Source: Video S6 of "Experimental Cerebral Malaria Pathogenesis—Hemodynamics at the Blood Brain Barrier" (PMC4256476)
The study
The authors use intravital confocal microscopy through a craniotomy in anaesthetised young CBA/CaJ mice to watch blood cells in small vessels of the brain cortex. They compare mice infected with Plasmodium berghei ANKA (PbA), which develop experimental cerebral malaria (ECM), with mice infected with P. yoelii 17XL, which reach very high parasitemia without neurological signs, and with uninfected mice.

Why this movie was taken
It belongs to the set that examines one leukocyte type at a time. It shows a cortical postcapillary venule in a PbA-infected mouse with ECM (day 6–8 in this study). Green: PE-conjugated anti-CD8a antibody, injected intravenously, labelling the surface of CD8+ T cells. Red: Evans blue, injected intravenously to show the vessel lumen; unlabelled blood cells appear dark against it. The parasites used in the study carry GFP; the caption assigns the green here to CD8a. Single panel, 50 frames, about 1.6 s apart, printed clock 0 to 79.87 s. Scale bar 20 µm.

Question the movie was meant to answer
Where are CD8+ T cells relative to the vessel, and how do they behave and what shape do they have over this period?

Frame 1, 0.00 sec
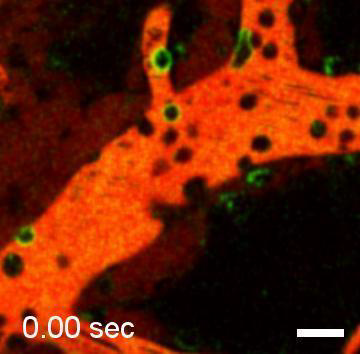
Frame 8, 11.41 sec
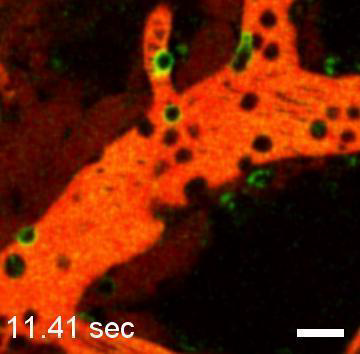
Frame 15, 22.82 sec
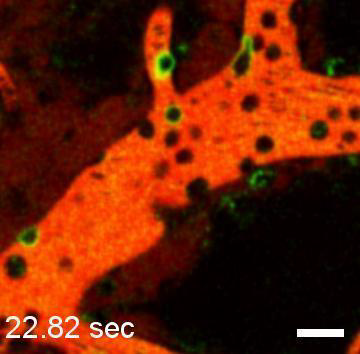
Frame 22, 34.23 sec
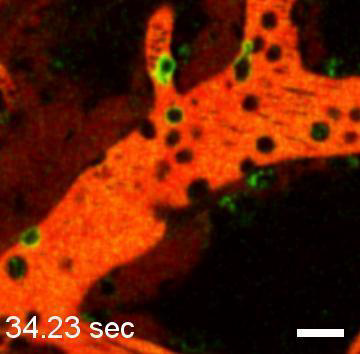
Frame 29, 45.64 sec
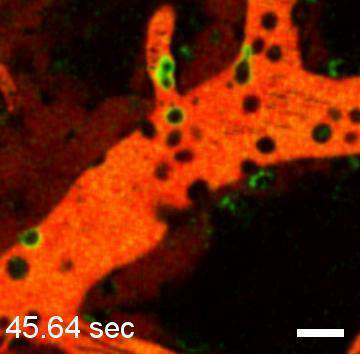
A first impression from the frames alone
T cell moves its interior forward through a waist while its brightest CD8a pole switches from venule-facing to upstream. Seen: a round cell first gathers CD8a on its venule side (about frames 5-22). A second dark compartment opens there (about frames 24-29), the rear compartment closes (frames 33-41), and the cell ends as a dark round front with a solid, very bright CD8a mass behind (frames 43-50), now at the tributary mouth. The sequence is orderly, takes about a minute and produces little net displacement at first. Inference: the T cell builds a membrane-rich front, moves cytoplasm and perhaps nucleus into it, then collapses the rear as a uropod. This is unlike simple crawling and unlike the rigid plugging expected of an arrested leukocyte. Alternatives are upstream pressure forcing the cell forward like an hourglass, or two overlapping CD8+ cells sliding past each other. The solid late rear mass keeps the two-cell reading alive.

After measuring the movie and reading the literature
Crawling T cell pours itself through a waist
In a small brain vessel of a mouse with cerebral malaria, one round CD8+ T cell appeared to move its contents forward through a narrow waist within about a minute, and ended with the ordinary shape of a crawling T cell, a round front and a bright tail.

The decisive tests, a depth series and a nuclear label, cannot be made from this file, so what follows is a description of one cell with an inferred cause. Of 4 intravascular CD8+ cells followed, 1 shows the sequence.

That cell, in the small tributary, goes from a ring, to a two-chambered body with a waist, to a dark round front with a solid bright tail over about 80 s. It is not drift, saturation or splicing, and the round CD8+ cell nearby shows nothing like it.

The rear chamber falls from 45 µm² at frame 22 to 15 at frame 41 and disappears; the front rises from 22 at frame 26 to 54 at frame 41 and 67 at frame 50. A fixed dividing line gives the same reciprocal change (r = -0.94 and -0.97). Against exact transfer, frame-to-frame changes match only moderately (-0.51) and the summed area grows about 18% from frame 26 to 41. Another cell's area also drifts upward, so part of this may be change of plane.

The first reader's CD8a switch is supported. A rear cap grows and overtakes the waist crest near frame 35, and the two then merge. My earlier idea that the bright zone simply stayed still is withdrawn: its near-zero average speed came from averaging two bands. What does stay in place, within about 0.9 µm from frame 25 to 40, is the waist crest. 'Little net displacement' is wrong: the rear edge moves at 4.9 and the front at 7.5 µm/min.

The likeliest account is ordinary amoeboid crawling by one cell (about 80%): front out, contents follow, rear becomes a uropod. A second CD8+ cell crawls in this end form in a wider vessel, so a tight fit is not required, but it shows no two-chambered stage and its bright zone moves steadily at 9.2 µm/min. The waist is thus seen in 1 of 2 crawlers. Blood cells flicker past the focal cell, against sealing. Two overlapping cells remain possible (about 12%).

The paper reports the behaviour in general terms: the caption of this video names a leading edge and trailing uropod, with speeds to about 9 µm/min. Figures 2 and 3 add no sequence. Front-first passage through a narrowing and uropod retraction are known. None of 4 other movies repeats the full sequence, though only one also labels CD8. What is left as new is the time course of a single cell.

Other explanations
1. Two overlapping CD8+ cells sliding past each other or through the plane: about 12%. For: two ring-like compartments, late solid mass, summed area and early total green both rise; reciprocal areas also arise if one cell leaves the plane as another enters. Against: one ring only before about f23, a continuous CD8a band linking the compartments, steady edge tracks, total green flat from f11 to f46. Not excluded without a z-stack.
2. Upstream pressure as the main cause: about 10%. For: movement is toward the venule. Against: blood-cell flicker beside the cell persists in all thirds (43, 40, 37 versus 7-8 in clear venule plasma), so it does not seal the vessel; the crawler in the wide vessel takes the same end form. Flow direction and speed not measured.
3. One cell rolling with a CD8a cap: about 5%. Against: a waist and two simultaneous interiors.
4. Passage through an endothelial pore: under 5%. Against: lumen dye in the notch beside the waist.
5. Artefact: under 2%.
Rivals 2-4 overlap with the single-cell account, so figures need not sum to 100.

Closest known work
Nearest: PMC4256476 (opened, source), same movie, reports crawling with leading edge and uropod. What is left as new is only the time course of one cell: two compartments, waist, rear cap overtaking.
PMC3777879 (opened, keyword passages): activated T cells send cytoplasm through an endothelial barrier first, then need myosin IIA, enriched at the uropod, to squeeze the nucleus through. Same order; differs as it is transendothelial with nucleus and myosin imaged.
PMC5131904 (opened, keyword passages): CD8+ T cells arrested or slowly crawling on brain vessels in ECM; no subcellular sequence in passages read.
PMC4643016 (opened, keyword passages): perivascular CD8+ arrest in ECM; no crawling-cell shape in passages read.
PMC2808253 (opened, keyword passages): lamellipodium extension and uropod retraction, uropod enriched in adhesion receptors; in vitro.
PMC3428288 (opened, keyword passages): activated T cells on ICAM-1, median 5.1 µm/min, uropod attachment-release-retraction cycles; in vitro.
PMC10557721 (opened): passages found did not describe a waist.
PMC3619129, PMC12307229, PMC11068741: search abstracts only.
Established knowledge, not tested by a tool: stationary constriction rings in crawling lymphocytes are classic.

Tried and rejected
Withdrawn from my first draft: 'the brightest CD8a zone is stationary and the pole switch is only a frame-of-reference effect'. Its overall fitted speed is -0.04 µm/min, but it moves +19.6 (f1-10), -3.8 (f11-35) and +6.2 µm/min (f36-50), because two separate bands are being averaged; the rear cap truly grows and overtakes. The second crawler's bright zone moves 9.2 µm/min, also against it.
Other: green-threshold masks joined dye bleed-through. Watershed outlines share a boundary, so repeated with a fixed split. 'Little net displacement' rejected. Sealing of the tributary rejected. Second crawler: front edge unreliable because it is dim, and its dark-body area merged with a neighbouring leukocyte or tissue early on, so no area is reported. The left round cell's dark area rose from 20 to 34 µm² without compartments, showing that plane-related area changes do occur in this movie. The other movies: an S9 CD4 cell grows a short tail, an S10 neutrophil keeps a bright pole, an S8 CD4 cell has a one-sided rim; none shows two compartments exchanging area.

